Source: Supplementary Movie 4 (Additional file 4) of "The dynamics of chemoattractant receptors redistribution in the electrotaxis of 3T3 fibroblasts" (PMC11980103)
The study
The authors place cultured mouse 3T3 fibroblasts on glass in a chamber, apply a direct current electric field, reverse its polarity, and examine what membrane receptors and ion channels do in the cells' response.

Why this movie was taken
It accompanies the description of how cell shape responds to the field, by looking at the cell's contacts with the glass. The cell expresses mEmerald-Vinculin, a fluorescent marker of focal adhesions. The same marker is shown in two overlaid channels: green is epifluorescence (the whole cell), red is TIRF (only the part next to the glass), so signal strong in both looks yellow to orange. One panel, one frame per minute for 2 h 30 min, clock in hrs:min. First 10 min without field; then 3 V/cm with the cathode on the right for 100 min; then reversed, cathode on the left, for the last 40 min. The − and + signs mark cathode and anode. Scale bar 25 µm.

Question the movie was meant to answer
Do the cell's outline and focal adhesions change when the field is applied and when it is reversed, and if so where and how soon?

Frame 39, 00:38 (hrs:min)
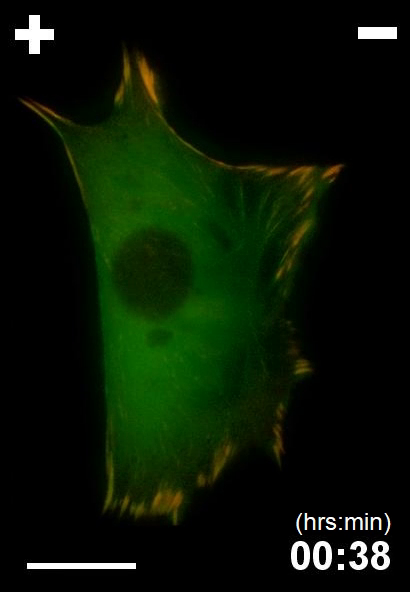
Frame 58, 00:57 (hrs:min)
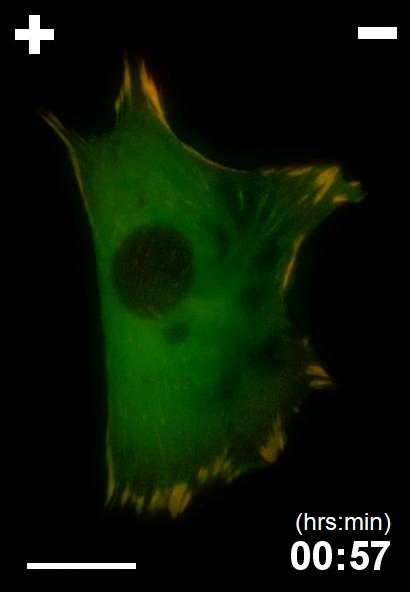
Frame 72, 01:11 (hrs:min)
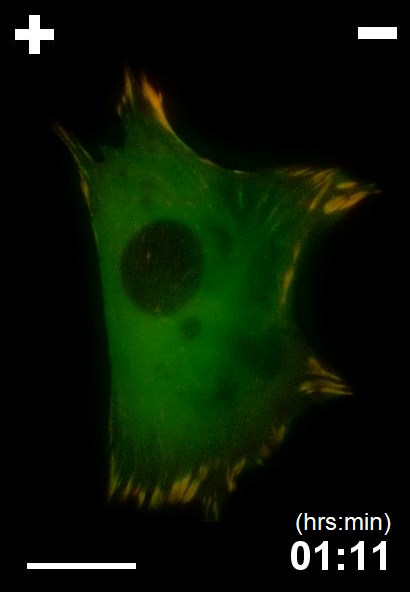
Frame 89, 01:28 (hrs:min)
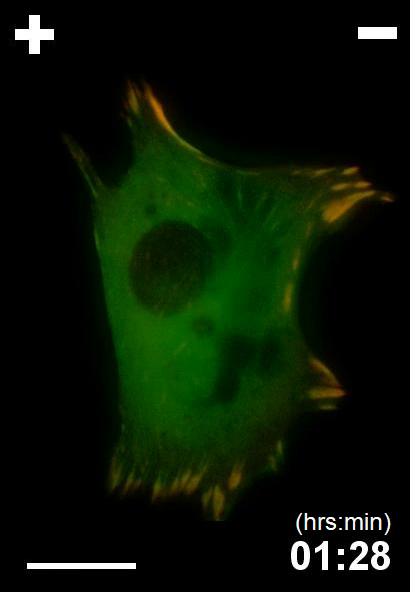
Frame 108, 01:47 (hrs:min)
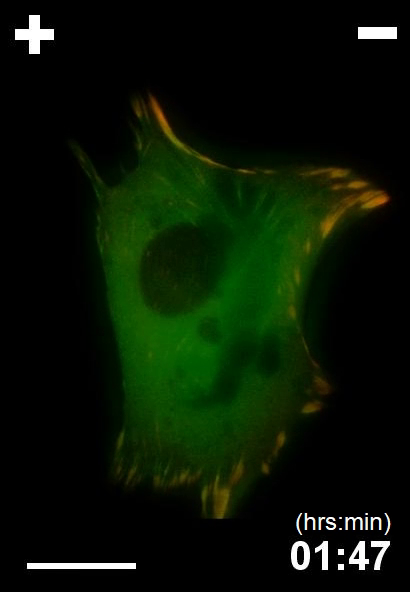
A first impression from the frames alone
A juxtanuclear body moves cathodally before the nucleus and does not return with it. Seen, by eye on the contact sheets: the body lies almost directly below the nucleus until about 00:29, then shifts toward the cathode from about 00:34. By about 01:00 it sits on the nucleus's lower cathodal side, having moved roughly 7-8 µm while the nucleus had hardly moved. The nucleus follows later. After reversal the nucleus drifts back but the body stays nearly in place. My notes recorded only that it moves with the nucleus. Known from other work: centrosome and Golgi can reposition toward the front in directed migration, including some electrotaxing cells. Inference: the body could mark or lie within such a region, or be a vacuole carried by cytoplasmic flow. Its early shift suggests the interior reorganises before the nucleus translocates.

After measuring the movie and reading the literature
Small body beside nucleus leads nucleus toward cathode
In one fibroblast (1 of 1 that could be tested), an unidentified dark body about 4 µm wide slid round the edge of the nucleus toward the cathode about 25 minutes before the nucleus moved that way, and after the field was reversed the nucleus crept back slightly while the body stayed put; whether the field caused this is untested.

First, what is missing: no label identifies the body, there is no field-free control beyond 10 min, and this is one body in one cell. None of the paper's three other movies can repeat the test, so cause and mechanism are untested.

What is seen: a fibroblast expressing vinculin has a sharp, vinculin-poor body about 4.4 µm wide beside its nucleus. I tracked it and the nucleus through all 150 frames, and the first reader's description holds. Until about 17 min after field onset the body sat below the nucleus and drifted about 1 µm toward the anode. At 27 min it turned and moved cathodally at about 0.3 µm/min. By 50 min it had gained about 7 µm, while the nucleus had slipped to 1.4 µm anodal of its start. The nucleus turned cathodal only at 51-53 min, by two measures. The adhesion pattern shifted by half a micrometre in all, so this is not drift. The body stayed 13-17 µm from the nuclear centre while its bearing changed by about 40°: it slid around the nuclear rim.

After reversal the nucleus went back 1.6-2.5 µm between frames 121 and 150, while the body ended where it was, apart from a dip of about 1.5 µm. This half is true but small: the body had almost stopped before reversal, and the film ends 40 min later.

What is the body? Probably not one of the dark patches further toward the cathode: those sit where the cell has left the glass and vanish within one frame at reversal, but the body remains. Its irregular outline and beaded tail fit a vesicular compartment. Its dark counterpart in TIRF hints at a low-lying vacuole, but is not significant against control spots. Rigid rotation with the nucleus is unlikely, since the nuclear long axis turned the other way; simple transport with the cell fails because the centroid moved 2 µm when the body moved 6. Local flow is not excluded. The cell centroid broke at 31 min, so the body moves with the cell's own advance; it is the nucleus that is late. In the EGFR movie a perinuclear cap did not follow the cathode, a confounded but unfavourable sign.

So the order, body before nucleus, is supported for this cell; 'centrosome or Golgi region' is only inferred. The paper mentions only protrusions, focal contacts and retraction for this movie. Turning of the nucleus-Golgi axis toward an imposed front (PMC8963884) and rearward nuclear movement in 3T3 cells (PMC8043254) are established. This is best read as a possible instance of that behaviour in electrotaxis: worth a labelled experiment, not a discovery.

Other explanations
1. Passive vacuole or inclusion carried by cytoplasm as the cell shifts (about 38%). For: body onset (27 min) close to cell-centroid onset (31 min); TIRF-dark counterpart; often rounded. Against: it moves 6-7 µm while the centroid moves 2 µm and the nucleus goes the other way, so whole-cell transport alone fails; local flow stays open, and I found no second intracellular marker to test it.
2. Rotation with the nucleus (about 10%, overlapping). For: near-constant radius. Against: nuclear long axis turns from about 90° to 120° while the body bearing falls from 98° to 59°, opposite sense; outline is not a material mark, so not excluded.
3. Extracellular pocket under the lifted ventral surface (about 7%). For: TIRF-dark. Against: the other dark patches lie in the TIRF-dark zone and disappear in one frame at reversal; the body does not.
4. Drift, focus or tracking artefact (<3%): adhesions shift 0.5 µm only, two nuclear measures agree, two trackers agree to f86, visible by eye.
5. Spontaneous polarity change unrelated to the field: cannot be excluded; only 10 min without field, and no no-field movie of this marker.

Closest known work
Nearest, opened at passages: PMC8963884. RPE1 cells: nucleus-Golgi axis aligns with migration, and local Cdc42 activation turns it in about 3 h (50% within 1 h on patterns); protrusion precedes polarized trafficking by about 20 min. Same: a juxtanuclear structure turns round the nucleus toward an imposed front. Differs: labelled Golgi, many cells, no electric field.
PMC8043254, opened at passages: NIH 3T3, nucleus moves rearward from the cell centroid during centrosome reorientation. Same: fibroblast type and rearward nuclear step. Differs: wound edge and LPA; here the body's advance far exceeds the nuclear retreat.
PMC4598171 (abstract opening only): mouse fibroblast cathodal galvanotaxis. PMC11231101 (abstract opening only): TGFβ in 3T3 electrotaxis. Neither abstract opening mentions organelle timing.
Golgi polarization in electric fields (CHO cells) and polarity in 3T3 in fields are recalled from memory, not found in the open collection and not checked.
Left as new: only the live order, body about 24 min before nucleus, and the unequal behaviour after polarity reversal, in one electrotaxing cell with no label for the body.

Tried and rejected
The first body trackers failed or jumped to a dark patch after about f90; replaced by a tracker guided by by-eye positions (a check gave no output). A check stopped on an error and was rerun as a check. The dark patch at the nucleus's upper right was considered as a fixed flow marker but rejected because it disappears with the ventral pockets at reversal. TIRF depth test not significant against control spots. EGFR cap as a repeat test: confounded, and at face value negative. Ellipse fits of the nucleus after about f140 are too small, so the left edge was used as well.

